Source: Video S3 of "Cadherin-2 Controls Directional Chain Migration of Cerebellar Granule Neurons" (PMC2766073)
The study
The authors film granule cells in the cerebellum of living, anaesthetised zebrafish embryos by confocal time-lapse, and test what the adhesion molecule Cadherin-2 does in them.

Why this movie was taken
It is the mutant counterpart of a wild-type film (Video S2). The embryo is homozygous for parachute R2.10 (pac-/-), a loss-of-function allele of cadherin-2, and was not rescued with mRNA; this mutant is known to have early neural tube defects. The gata1:GFP transgene (shown in grey) labels migrating and differentiating cerebellar granule cells; the line also expresses GFP in developing red blood cells. Single panel, dorsal view, anterior left, opening with a title card. Printed labels: mes (mesencephalon), hb (hindbrain), MHB (midbrain-hindbrain boundary, dashed line). The last frame also has a dashed outline and arrowheads drawn by the authors. Time is printed in hours post fertilization (hpf); the last frame reads 96 hpf. Start time, frame interval and scale are not given.

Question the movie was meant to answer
How do granule cells move, and where are they positioned over time, in an embryo lacking functional Cadherin-2?

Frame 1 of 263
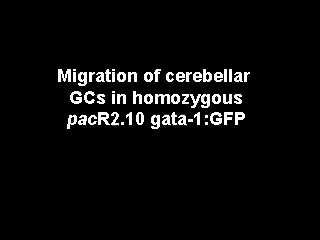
Cerebellar granule cells, the small excitatory neurons of the cerebellum, are the subject here, in a living zebrafish embryo that lacks functional Cadherin-2. From other work, their progenitors arise in the rhombic lip, the dorsal germinal zone of the anterior hindbrain. Postmitotic granule cells leave it, move first toward the midbrain-hindbrain boundary, and then travel within the cerebellum to form clusters near the midline and more laterally, often keeping contact with one another as they go.

Cadherin-2 (N-cadherin) is a calcium-dependent adhesion molecule that binds its like on neighbouring cells and links through catenins to actin. It could therefore hold migrating neurons together, give them traction, or help orient the machinery that pulls the nucleus forward. Losing it might stop movement, or leave cells motile but poorly directed. The gata1:GFP reporter will show where granule cells go, though blood cells also carry it. Because pac mutants already have a malformed neural tube, misplaced neurons could reflect disturbed surroundings as well as a defect in the granule cells themselves.

So far only the title card naming the homozygous pacR2.10 embryo is shown; no tissue is visible, so the granule cells' starting state cannot yet be judged.

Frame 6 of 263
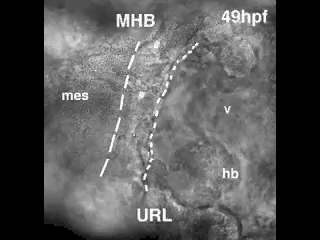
At 49 hpf the mutant cerebellum lies as a narrow strip of tissue between the midbrain-hindbrain boundary and the upper rhombic lip (URL), the germinal edge facing the fourth ventricle (v). So despite lacking functional Cadherin-2, this embryo has kept a recognisable boundary and rhombic lip, giving granule cells both a source and a nearby first target. A wild-type-like route would carry them forward across this strip.

The surrounding brain does look disturbed: rounded masses of tissue bulge beside the ventricle in the hindbrain. That would fit the weakened neuroepithelial cohesion known in pac mutants, though one view cannot prove the cause, and it keeps the disturbed-surroundings explanation open.

Two compact bright spots within the strip could be early gata1:GFP granule cells, but tissue contrast dominates this view and blood cells are possible. This is an anatomical starting point, so no migration can be read from it yet.

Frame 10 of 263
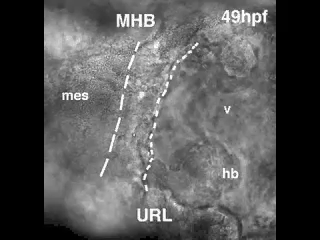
The mutant cerebellum shows no visible change here: the two bright candidate granule cells keep their places between the rhombic lip and the midbrain-hindbrain boundary, and the clock stays at 49 hpf. Even the surrounding tissue texture is essentially identical, so this is probably one annotated time point held on screen. The stillness therefore cannot be taken as a sign that granule cells without Cadherin-2 fail to move.

These positions serve as a reference for what follows. If loss of Cadherin-2 blocks motility, labelled cells should stay near the rhombic lip; if it mainly disturbs direction or cell-to-cell cohesion, they should move but stray, turn back or scatter instead of advancing together toward the boundary.

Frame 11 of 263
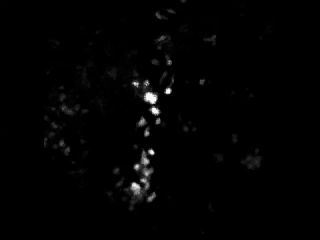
With the view now switched from tissue contrast to gata1:GFP fluorescence, the mutant proves to have many granule cells expressing the reporter. Functional Cadherin-2 is therefore not required to produce these cells or to switch the transgene on. If the two views are aligned, most bright cells line the upper rhombic lip, as expected for neurons recently born there, while a few sit farther forward, closer to the midbrain-hindbrain boundary. Those may already have left the lip, but one time point cannot show their path.

The cells form two loose groups separated by a sparse stretch, and several touch, so some contact persists without Cadherin-2, perhaps through other adhesion molecules or simple crowding. Dimmer cells in the midbrain and hindbrain could be blood cells or weak off-target expression.

The two bright spots I proposed earlier as granule cells do not clearly match the GFP cells and should not serve as migration references.

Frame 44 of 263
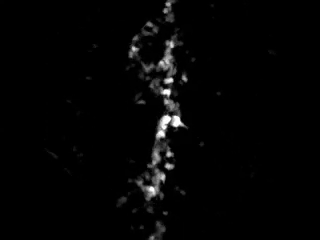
Granule cells lacking Cadherin-2 are clearly motile and change shape, so this adhesion molecule is not essential for movement itself. The brightest group loosens and travels along the strip toward the sparse stretch, probably the midline, while the bright cells on the far side of the gap shift much less, so tissue drift alone cannot explain it. These cells alternate between rounded and elongated shapes, and one ends with a thin process pointing back toward the hindbrain, away from the boundary. That could be a trailing process or misdirected polarity.

More cells become visible, through new gata1:GFP expression or arrival into view, and the two groups join into a nearly continuous band. On one side, a few cells form an arc ahead of it, so some forward positioning occurs, but most cells stay in the band rather than advancing together. This favours faulty direction or coordination over paralysis. Cells still touch, so contact alone does not seem to ensure a joint forward advance.

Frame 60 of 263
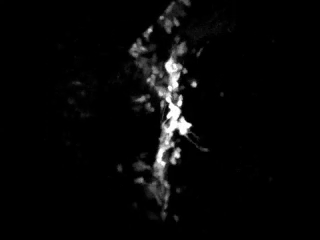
Some mutant granule cells are now growing long, fine processes while their bodies stay near the rhombic lip. The bright cell with the backward-pointing extension barely shifts, yet its process forks at the tip, lengthens into the hindbrain and meets a dim body already lying there, with a second process beside it. A trailing process would follow a departing soma, so that reading now looks unlikely. It could be an early axon or an exploring leading process pointed the wrong way; only whether a soma moves along it could tell these apart. The dim body could be another cell or part of a process not previously resolved.

Thin fibres also appear along the band's forward edge and run side to side, resembling early parallel fibres, the granule cell axons. Neurite growth therefore appears to start without Cadherin-2 and without normal positioning.

Meanwhile a few bright cells slide along the band and fill gaps near the probable midline, making it denser, although rising GFP may contribute. The forward arc partly fills in, but no group advances to the boundary, which still favours misdirected or uncoordinated movement.

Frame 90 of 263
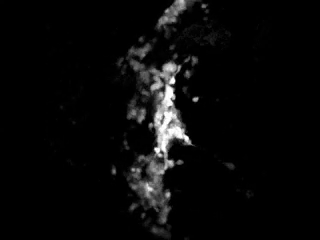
The granule cells keep moving without Cadherin-2, but many travel along the rhombic lip band rather than toward the midbrain-hindbrain boundary. The bright group on one side slides steadily toward the probable midline, and bright cells from the other side also seem to draw inward, packing a dense central cluster. They can still converge and touch, yet this cluster makes little forward advance.

At its rear edge, a small spindle-shaped soma emerges along the path of the backward-pointing process and extends a tip into the hindbrain. It then stalls, rounds up and ends beside the cluster again, by turning back or as the cluster shifts toward it. This favours a leading process of a wrongly polarised migrating cell over an axon, although the soma could instead be the dim body the process had met, pulled inward. Another dim cell, deeper in the hindbrain, stays almost still and points a thin process back toward the cluster.

Dim cells fill in forward of the band on both sides, through arrival or rising GFP. Some forward positioning thus persists, and the defect looks more like poor directional control than immobility.

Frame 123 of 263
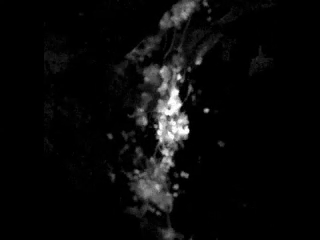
The cells of the central mutant cluster hold their place near the rhombic lip and round up, while the cells that had lain farther forward become harder to see. The signal ahead of the cluster falls to about half late in the interval; some of these cells may draw back into the cluster's shoulder, sink deeper or leave focus, but forward positioning is clearly not building up. The backward-pointing process disappears early, and the cells at its base end up in the cluster's rear edge. That supports a transient leading process over an axon, although the dim hindbrain cell vanishes too.

Long, thin fibres then appear between the central cluster and the lateral group on one side, and they persist. They could be axons, but a faint sheet-like cell comes into view beside them, so its tethers are an alternative.

Within the cluster, cells keep changing shape and swapping neighbours without a joint forward advance. A chain of cells bridges the gap to the other lateral group, while a few rounded cells sit apart behind that group. The small forward clump keeps its place and puts out short processes. Cells thus cohere locally and remain active, but do not turn this activity into coordinated forward migration.

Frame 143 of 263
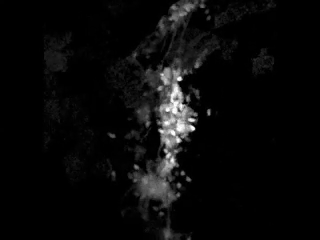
The granule cells of the central cluster now point backward instead of advancing. Cells along its rear edge separate into elongated bodies that splay toward the hindbrain, and this fan persists, but the edge moves back no farther than a bright isolated cell standing behind it. The cells thus elongate and protrude the wrong way without yet migrating backward. Their long axes point away from the midbrain-hindbrain boundary, which extends the case for misdirected polarity beyond the single earlier cell. Without Cadherin-2, contacts probably fail to give these neurons a shared front. Alternatively, a poorly cohesive tissue edge may simply let them splay toward the ventricle.

On the cluster's flank, a small, dim spindle-shaped cell linked to the group by a fine process changes shape and its link comes and goes, so some contacts are probably short-lived.

The fibres to one lateral group persist and more parallel strands become visible, but a sheet-like cell lies along them, so axons and its tethers cannot be separated. The signal forward of the cluster falls further, to about a third; the forward clump dims without advancing and its short processes fade, which could reflect depth or focus.

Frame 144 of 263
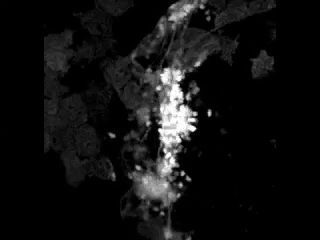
The mutant granule cells hold their arrangement over this single step. Granule cells, broad flat cells over the midbrain and fibres all brighten together while somata and processes stay almost in place, so this is probably a change in acquisition or display rather than a burst of gata1:GFP expression. The central cluster is now too bright to separate its cells reliably.

The stronger signal does test some earlier readings. The rear-edge cells still point their elongated bodies toward the hindbrain, and the bright isolated cell behind them shows no link to the cluster. The dimmer cells on the cluster's flank lie too close to it to say whether their contact is really lost. A sheet-like cell now stands out along the strands to the lateral group, so some of those may be its tethers rather than parallel fibres; a curved process beside the opposite group could be a neurite.

The forward clump and a thin process beside it remain, so its earlier dimming was not loss of the cells. Faint bodies also appear deeper in the hindbrain; they may be weakly labelled cells that went undetected before, rather than new arrivals.

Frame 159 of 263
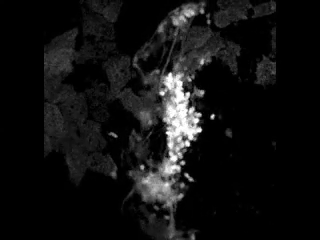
The central granule cells remain densely packed near the rhombic lip, turning over their shapes without advancing toward the boundary. Elongated rear-edge cells mostly become shorter and rounder, while the narrow bridge to one lateral group resolves into more distinct rounded somata. The cluster and the isolated cell behind it shift backward together, about twice as far as the forward-lying cells and the overlying flat cells. Whole-embryo drift therefore does not account for all of it; the hind part of the tissue is probably carried back by growth or deformation. Rear-edge cells do not outrun the isolated cell, so the earlier fan led to no separate backward migration; those cells probably extended, then retracted or settled, unable to turn protrusion into net movement without Cadherin-2.

The isolated cell stays apart, and a small loose group on the cluster's flank keeps changing shape, with fine strands toward the cluster. On the other side, the fibres to the lateral group persist, one becoming thicker and straighter, as bundled axons or a sheet cell's tether would.

The broad, dim polygons over the midbrain have sharp, flat cell outlines and are probably overlying skin cells.

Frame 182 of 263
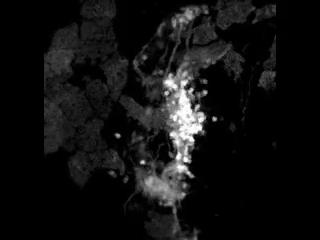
The mutant granule cells keep elaborating neurites while the central cluster loosens instead of advancing. Forward of the bridge between the cluster and one lateral group, wavy, sometimes forked processes become visible, lengthen and change course, as exploring growth cones would. One rises from the lateral group and arches toward the cluster, where a small soma beside the bridge sends up a process of its own. They do not draw somata forward, so axon or dendrite growth is likelier than migration.

The bridge thins into elongated cells, and its junction with the lateral group shifts backward. There the cells meet a spindle-shaped pair that had lain just behind them, so contact can form without Cadherin-2. The cluster's front dims and recedes slightly, and rounded cells stand out at its ragged edges, suggesting weak cohesion, although focus may contribute.

Two thin, beaded fibres also grow over the hindbrain from the opposite lateral side toward the midline, side by side, one leading and the other lagging. They are probably axons, but their cells of origin are hidden, so they may not be granule cells'. The strands to that side's lateral group persist, but a sheet-like cell beside them splits apart with strands left spanning the gap, so at least some are probably its tethers.

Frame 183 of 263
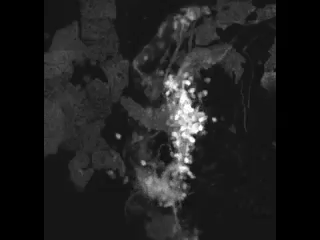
The mutant granule cells keep their arrangement over this step: the central cluster stays near the rhombic lip, and the isolated cell behind it and both lateral groups barely move. The background lifts and saturation falls across the whole field, so the dimmer core reflects a change in acquisition or display rather than loss of gata1:GFP. It now resolves into many rounded or wedge-shaped somata, some with short projections at the rear edge. Granule cells thus remain closely packed without Cadherin-2, though packing does not prove firm adhesion.

The fine neurites also keep their layout. Forward of the bridge, the process rising from the lateral group and the one rising from the small soma beside the cluster now look like one continuous, beaded arch. Their tips have probably met, although the display change may simply reveal a thin join that was there before. Contact between neurites would not require Cadherin-2. The two hindbrain fibres appear more continuous, and the leading tip reaches only slightly farther, no more than a few steps of its earlier growth. The strands to the lateral group persist.

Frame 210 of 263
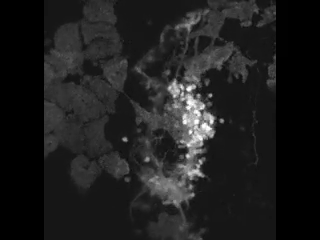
The mutant granule cells still pack near the rhombic lip and move farther from the boundary. The central cluster, the isolated cell behind it and the lateral group joined by the bridge shift backward together, several times as far as the forward-lying cells or the overlying skin cells. This is therefore not simple drift; probably the hind part of the cerebellum is carried back as it grows or deforms. Within the cluster, cells rearrange into a broader, rounder mass. Dim signal becomes visible along its front, but much of it belongs to an overlying sheet-like cell, and no bright group leads toward the boundary.

Neurites remain active. The lagging hindbrain fibre meets the leading one and runs along it, so these probable axons can still bundle in a Cadherin-2 mutant. The joint tip then extends well past the cluster's midline level and stalls, as an axon crossing the midline might. Forward of the bridge, fine processes keep branching; the arch opens, leaving its base on a stalk from the lateral group.

Overlying skin cells round up and gaps widen between them; one sheet-like cell narrows to a thin tether. Imaging stress is possible, so late stalling need not reflect Cadherin-2 loss alone.

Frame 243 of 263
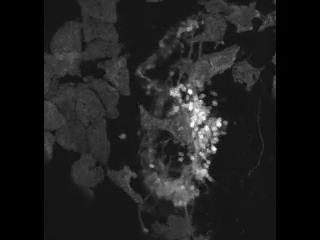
The mutant granule cells now loosen from one another without dispersing toward the boundary. The compact cluster stretches along the rhombic lip and resolves into many rounded somata with dark gaps between them. Early on, a clump bulges from its rear edge toward the hindbrain and reaches the cell that had stood isolated behind it, so the two touch in this view. Two small cells sit in the space forward of the bridge, but no group follows. Weak cohesion with poor forward guidance fits, although rounding from late imaging stress is possible.

The hindbrain fibre, whose tip had stalled, resumes growth early and hooks forward, then gains little. Processes forward of the bridge continue remodelling.

Overlying skin-like cells also act: one loses its thin tether late, while another elongates and spreads. At least two thick strands beside the opposite lateral group end on such sheet-like cells at both ends, so these are probably retraction fibres rather than granule-cell axons.

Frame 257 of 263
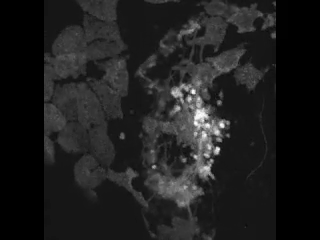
The mutant granule cells regroup locally, but still do not advance toward the midbrain-hindbrain boundary. Midway along the cluster, several bright somata close up into one dense patch, while somata toward the bridge stay rounded with dark gaps between them. Cells without functional Cadherin-2 can thus gather as well as loosen, but the grouping is patchy and has no shared front. The rear clump moves back only about as far as the hindbrain fibre behind it, so this is mostly drift.

Of the two small cells forward of the bridge, the upper fades partway through and the other remains just ahead of the cluster. Death, merging or leaving focus could explain the loss. Either way, they lead no forward stream.

The hindbrain fibre's tip gains slightly at most. Meanwhile, the overlying skin-like sheet withdraws its pointed forward corner and rounds that lobe, so surface-cell remodelling, perhaps imaging stress, continues alongside the granule cell behaviour.

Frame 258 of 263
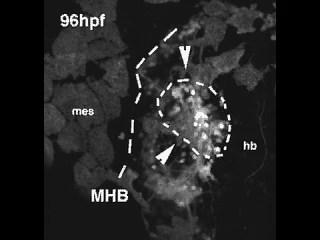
By 96 hpf, about two days after the 49 hpf reference, most bright mutant granule cells have gathered into one main irregular cluster at the probable midline rather than separate, ordered groups, although labelled cells also lie outside it, notably in the lateral mass beside it. Little changes biologically over this step: bright somata keep their places, and the general dimming is probably a display change at the annotated end point. The brightest cells lie about twice as far behind the drawn midbrain-hindbrain boundary as the bright cells did at the start, partly because the tissue itself has shifted back. In the authors' wild-type film, bright cells at 86 hpf form a paired cluster against the boundary on each side of a cell-poor midline crossed by fibres.

The outline also takes in a forward lobe on one side, much closer to the boundary, and a lone labelled cell sits at the boundary itself, so forward positioning is partial and lopsided. An overlying sheet-like cell adds some of the lobe's signal.

The endpoint thus fits cells that can move, touch and probably extend neurites without Cadherin-2, yet lack coordinated direction. This film alone cannot separate a granule cell defect from a malformed brain, but mutant cells placed in wild-type hosts in the authors' transplant film also move without shared direction, as expected if the cells themselves need Cadherin-2.

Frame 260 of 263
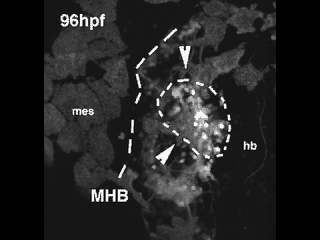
The mutant granule cells show no visible change: the same bright somata, the pair of small cells just forward of the cluster and the hindbrain fibre all keep their places and shapes while the clock stays at 96 hpf. This is probably the annotated end point held on screen, so the stillness says nothing about whether cells without Cadherin-2 have stopped moving or settled.

The held view shows how incomplete the gathering is, with labelled cells and fine fibres outside the authors' outline. The outlined group is itself lopsided, with its brightest somata toward the hindbrain and dimmer ones reaching toward the midbrain-hindbrain boundary. That uneven spread still fits cells that move but share no consistent direction, although the malformed mutant brain may add to it.

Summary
Granule cells are born in the upper rhombic lip and normally move forward in contact-linked chains toward the midbrain-hindbrain boundary, then settle in clusters. Cadherin-2, which binds its like on neighbouring cells and couples to actin, holds these chains together and helps direct them (PMC10368569). In this mutant at 49 hpf, the boundary and rhombic lip were recognisable but the hindbrain looked malformed. When fluorescence began (frame 11), gata1:GFP cells formed two loose groups, mostly along the lip. Between 49 and 96 hpf, with intermediate times unprinted, cells changed shape and slid along the lip toward the probable midline, packing a central cluster by frame 90. Dim cells ahead of it then faded (frames 112–143). Some cells pointed protrusions or elongated bodies toward the hindbrain (frames 44–143), without migrating back individually. Later the cluster and the cell behind it moved backward together relative to forward-lying cells (frames 144–243), probably carried by the tissue. Fine neurites grew and remodelled, although some thick strands probably belonged to skin. The cluster tightened, loosened and partly regrouped (frames 210–257). At 96 hpf most bright cells lay well behind the boundary, in one main, lopsided group.

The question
Largely answered for position, partly for movement. Granule cells without functional Cadherin-2 move, touch and probably extend neurites, but show no coordinated forward migration. Many move along the rhombic lip or briefly orient backward, and the brightest cells end about twice as far behind the drawn boundary as at the start. In the authors' wild-type film, cells already line the boundary at 48 hpf, and at 86 hpf they form a cluster on each side of a cell-poor midline; here the main cluster fills the probable midline. Forward positioning is limited and uneven: an early arc and clump (frames 44–144) and the outlined forward lobe, where overlying skin adds signal. Crowding and display changes prevent reliable tracking of single cells. This one embryo cannot show whether the fault lies in the cells or their malformed surroundings, but the authors' film of mutant cells in wild-type hosts shows similarly undirected tracks, which points to the cells themselves.

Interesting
1. Backward-pointing granule cells (frames 44–143). Cadherin-2 contacts may help set the front of a migrating neuron. The orientation is clear but its cause is uncertain, since a splaying tissue edge could do the same. Labelling centrosomes and membranes in single mutant cells within wild-type hosts would test this.

2. Two beaded fibres grow over the hindbrain, the second joining the first; together they pass the cluster's midline level, pause, then hook forward (frames 162–260). They are probably axons that grow and bundle without Cadherin-2. Lateral granule cells do send axons to the dorsal hindbrain (PMC10368569), but the origin here is hidden. Single-cell labelling or photoconversion would identify it.

3. Sheet-like, skin-like cells round up, separate, spread and withdraw tethers (frames 182–257). Similar sheets appear in the wild-type film and around transplanted cells in wild-type hosts, so their presence is not a mutant effect. Their identity is only probable, and imaging stress may add to the remodelling. A skin marker, and embryos imaged often or only at the end, would separate these.

